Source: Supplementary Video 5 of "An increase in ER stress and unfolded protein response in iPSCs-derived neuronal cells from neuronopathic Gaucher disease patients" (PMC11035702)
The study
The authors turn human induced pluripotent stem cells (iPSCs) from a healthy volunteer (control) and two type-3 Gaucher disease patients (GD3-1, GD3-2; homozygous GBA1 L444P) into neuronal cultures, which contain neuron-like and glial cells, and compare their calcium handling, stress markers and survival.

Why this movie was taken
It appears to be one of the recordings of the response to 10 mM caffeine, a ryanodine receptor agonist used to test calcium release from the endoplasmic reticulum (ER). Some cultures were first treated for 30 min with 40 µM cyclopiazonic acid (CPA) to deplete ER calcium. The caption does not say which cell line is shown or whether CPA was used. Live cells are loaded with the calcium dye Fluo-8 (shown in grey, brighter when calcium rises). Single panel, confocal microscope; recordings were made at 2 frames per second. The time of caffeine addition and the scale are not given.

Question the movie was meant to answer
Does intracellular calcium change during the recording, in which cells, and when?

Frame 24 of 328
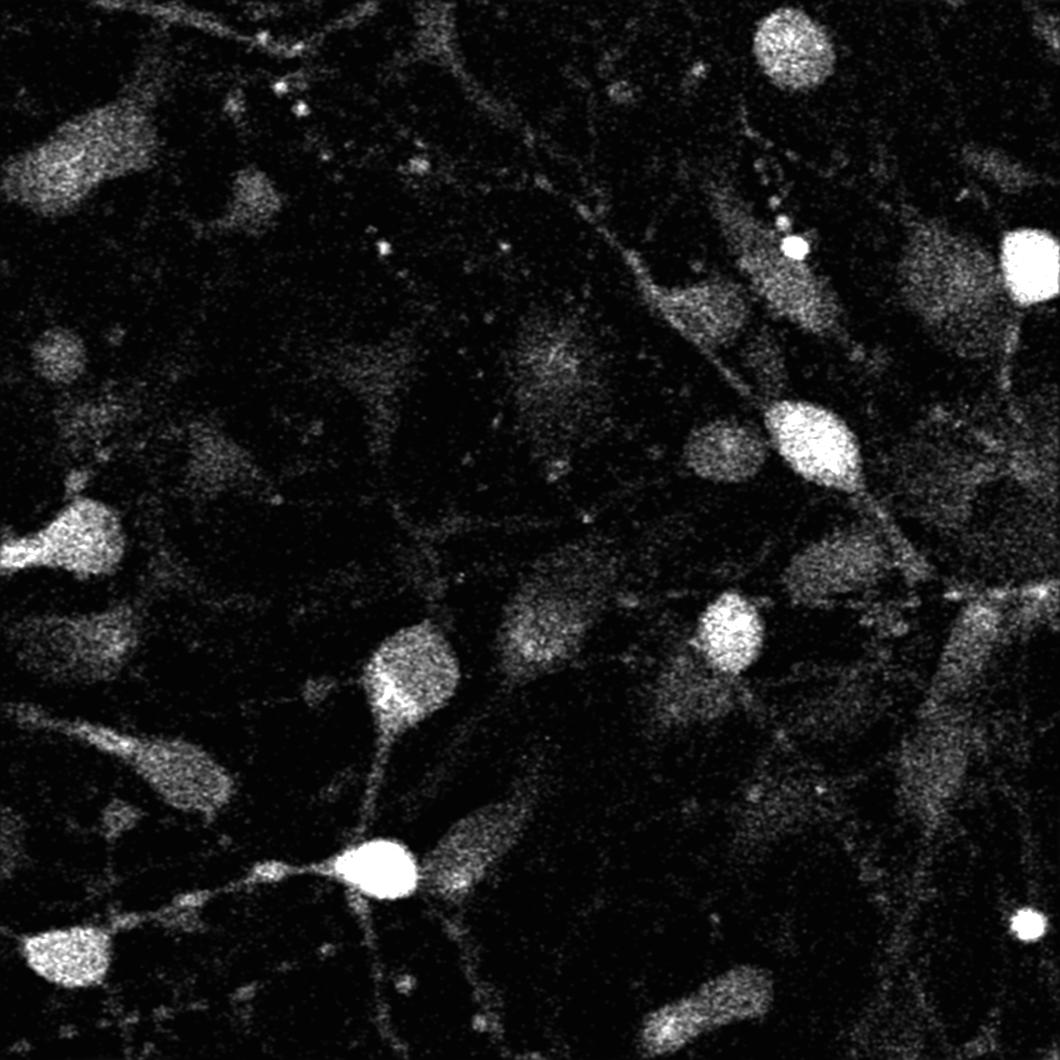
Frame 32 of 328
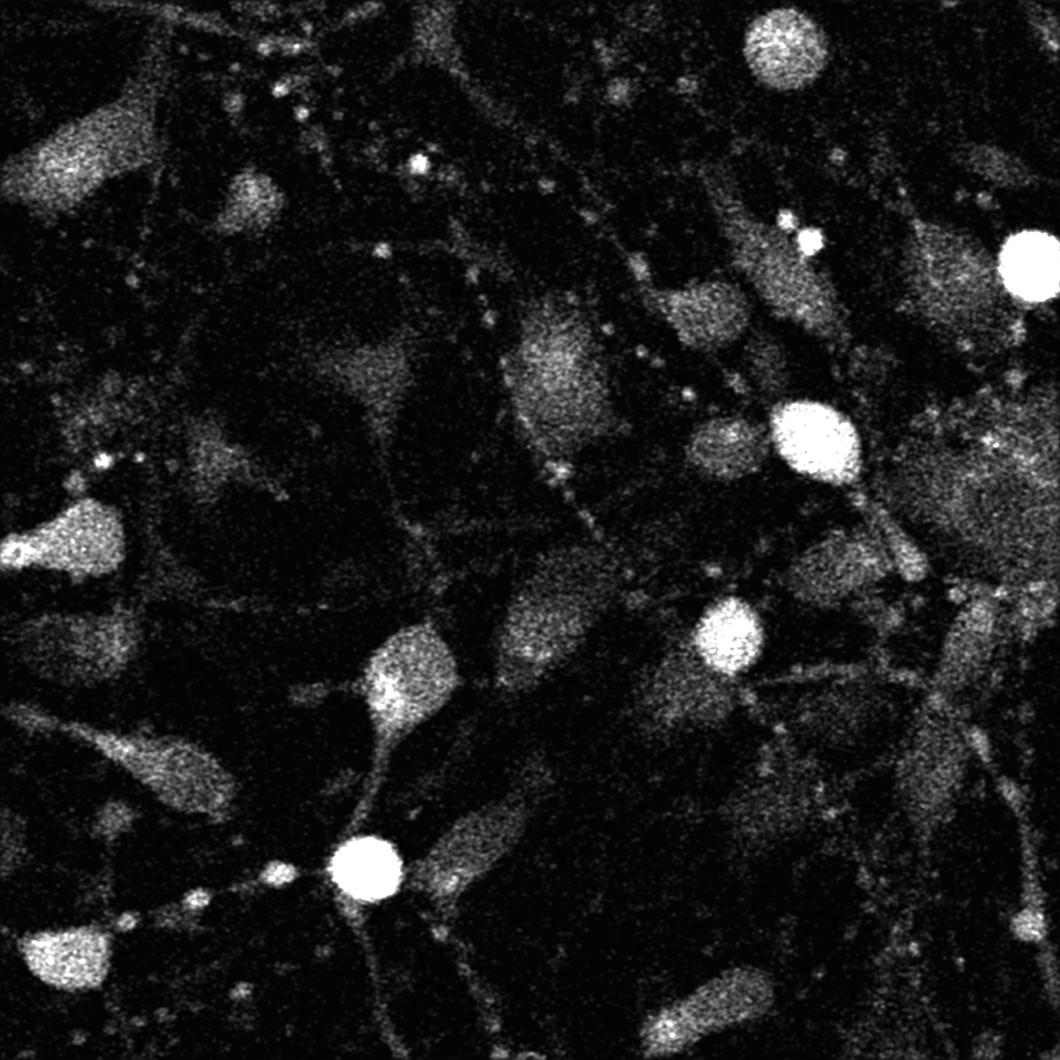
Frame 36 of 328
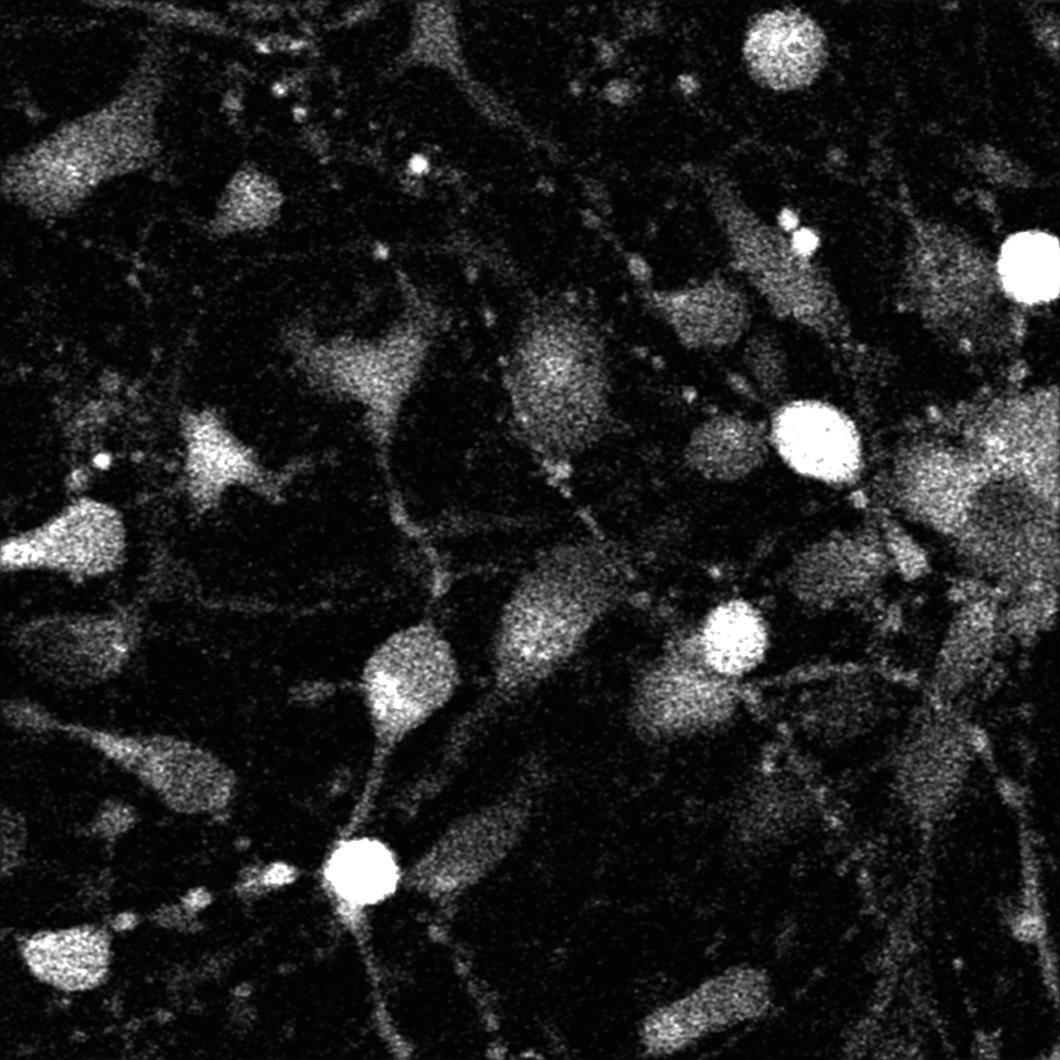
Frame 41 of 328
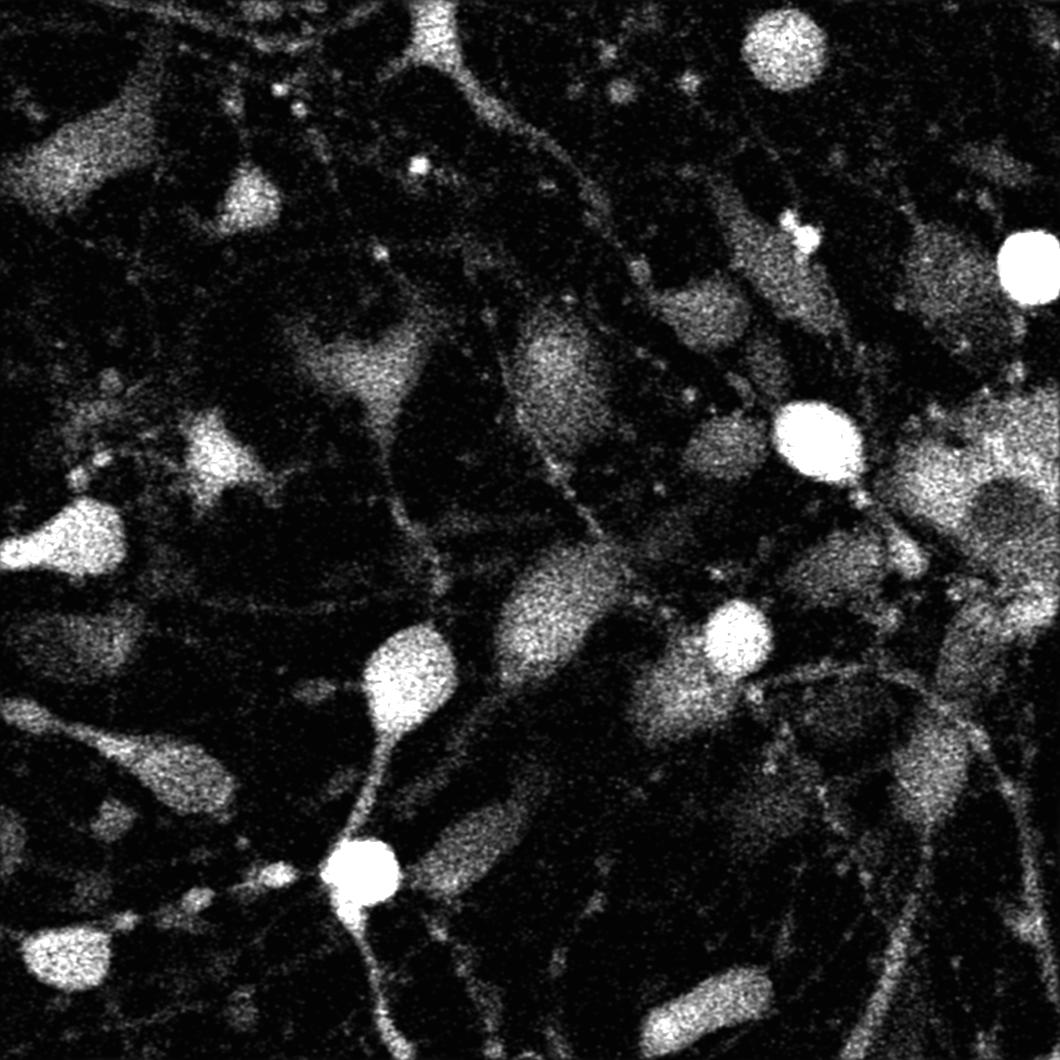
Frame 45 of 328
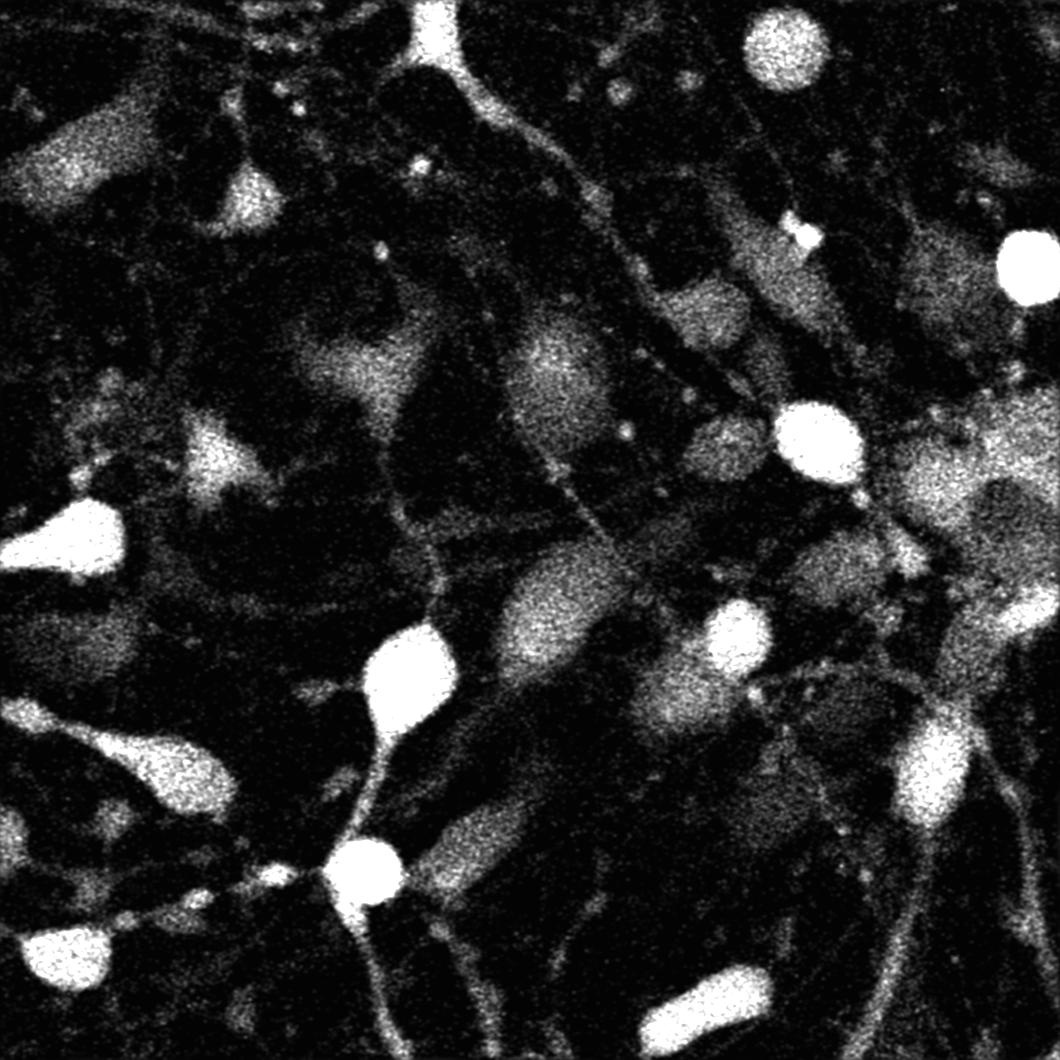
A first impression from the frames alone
Neurites bead and somata round up within seconds, then recover while calcium is still high. Seen: between frames 24 and 32 the lower-left soma becomes a near-sphere and its processes turn into strings of beads. The central spindle's lower process narrows to a beaded neck with a club-shaped swelling beyond it (frames 32 to 52). By frames 61 to 76 both processes are largely continuous again, although both somata are still saturated. Established: neurites can pearl reversibly under osmotic or membrane-tension stress. Inference: a mechanical or osmotic stress from the added solution, with rapid volume recovery, fits better than calcium-driven cytoskeletal breakdown, because the shape reverses before calcium does. A change of focus may contribute, but it does not easily explain a soma rounding and later regaining its taper.

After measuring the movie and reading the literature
Nerve fibres bead briefly when liquid is added
In 3 of 6 recordings, nerve fibres turned into strings of beads within about 1-5 seconds of the cells being visibly disturbed by added drug solution, and at least partly smoothed out again; whether the push, an osmotic change or local calcium caused it was not tested.

What was not tested comes first: there is no vehicle addition, osmolarity record, z-stack or calcium buffering, so the cause stays inferred.

The first reader's shape change is real in this movie. The lower-left neuron's left process becomes beaded over about 4 s (unevenness 0.31-0.35 to 0.70) and is smooth again by frame 60, while its brightness peaks near frame 62. Three of three hand-picked somata round and regain their taper, but among 12 auto-detected objects 58% became rounder and 33% longer. Saturation exaggerates the first two; the third is already rounder (1.34 to 1.22) before it saturates. The central spindle's neck recovers less completely.

Beading appears in 3 of 6 movies: this one, Video 3 and Video 6. Population-level rounding appears only here. The three beading movies are the three with large non-uniform displacement at addition (9.8-14.2 px against about 2 or less). With six movies and a threshold set afterwards this is suggestive, and the measure may partly reflect the beading itself: soma-centroid shifts do not separate Video 6 from Videos 1 and 4.

Video 6, matched by eye to GD3-2 with CPA, argues most against caffeine-evoked release: its one traced neurite beads within about a second while median soma brightness is 1.02x. Yet calcium is not silent: Figure 4b shows about +0.3 dF/F, and field and neurite signal rise about 11% and 35%. In the main movie's lower-left cell brightening precedes rounding. Local calcium entry triggered by force remains possible.

Addition-triggered beading is the best reading, about 70%. Mechanical and osmotic causes are not separated. Unbrightened somata here widen by 9-10%, favouring swelling; but Video 6 overlaps unbeaded Video 2 in radius, against it. A section shift may contribute.

The source text and supplements I searched do not mention beading; Figure 4 plots only soma signals and projections. The phenomenon is known: puffing Hank's buffer beads cultured axons within 5 s. What remains new is small: faster recovery, clean in 1 of 3 traces; Video 6 falls only partway to baseline and Video 3 drifts up again late. A Gaucher link (3 of 4 patient movies, 0 of 2 control) is confounded with disturbance.

The useful test is vehicle addition at matched flow and osmolarity with z-stacks.

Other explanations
1. Osmotic swelling from an unmatched addition or evaporated bath, as sole or main cause (about 20%). For: radius +9-10% before brightening in main; area +11% main, +9% Video 3, +6% Video 6 against 1.5-3% elsewhere at the 10th frame. Against: radius in Video 6 (+2-4%) overlaps Video 2 (+3-4%) which shows no clear beading; Videos 1, 2, 4 had the same nominal solution. Osmolarity test not possible.
2. Caffeine-evoked ER calcium release as cause (about 12%). For: lower-left cell brightens before it rounds. Against: beading in the one CPA movie, recovery at high calcium in the main traced process. Calcium entry downstream of force (as in the TRPV4 model) is not excluded and counts under the main reading.
3. Focus or section shift (about 12% as sole cause). For: brightness step and jitter at addition, no z-stack, neurites fading in and out of plane; edge width falls in Videos 3 and 6 at the event. Against: discrete beads replace a smooth neurite and hold their sites before fading; Videos 1 and 2 shift globally by up to 3.4 and 2.2 px without clear beading.
4. Saturation: contributes to the round outline of the lower-left and central somata; does not explain early rounding of the third soma or beading of dim neurites.
5. Gaucher fragility (about 5%): patient 3 of 4 movies, control 0 of 2, but confounded with displacement; the undisturbed patient movie (Video 4) shows none.

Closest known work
Nearest, PMC7886671 (passages opened; reviews Gu et al. 2017, original not opened): puffing plain Hank's buffer, identical to the bath, makes varicosities in cultured hippocampal axons in under 5 s, reversibly, found by accident in a drug-perfusion control; a TRPV4-calcium model is proposed. Same: fluid trigger, buffer, onset, reversibility. Differs: controlled puff up to 150 s and over 20 min to half recovery, against 15-20 s in the one cleanly measured process here; human iPSC-derived cells; bolus of caffeine solution; three somata also round.
PMC8785443 (passages opened): transverse compression by puffing gives varicosities in 5 s or less, same slow recovery.
PMC12502544 and PMC3674721 (openings only): excitotoxic long-lasting dendritic beading, and caffeine-containing drink components causing degenerative beading; both differ in time course.
Reversible osmotic pearling is from memory; searches retrieved no matching paper.
Left as new: only the incidental setting and the faster recovery in one process, with a likely simple reason (brief push).

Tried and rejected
Random sampling of neurites was not done: the traces were placed where beading was seen, and Videos 1, 2 and 4 have no traced neurite, only viewed crops and the field index. That index rose in Video 2 (5.5 to 6.7) and slightly in Video 1 (3.8 to 4.4), was flat in Video 4, and rose 6.0 to 7.0 in Video 3 and 5.4 to 7.8 in Video 6; Videos 2 and 3 therefore overlap on it, though no bead strings were seen in Video 2. main_thin was contaminated by a soma. A check failed and was rerun as 28. Soma size after about frame 36 in the main movie was rejected for saturation. Auto-segmentation included some debris (the 10 px maximum shift in Video 6 may be one). No Gaucher beading paper found.

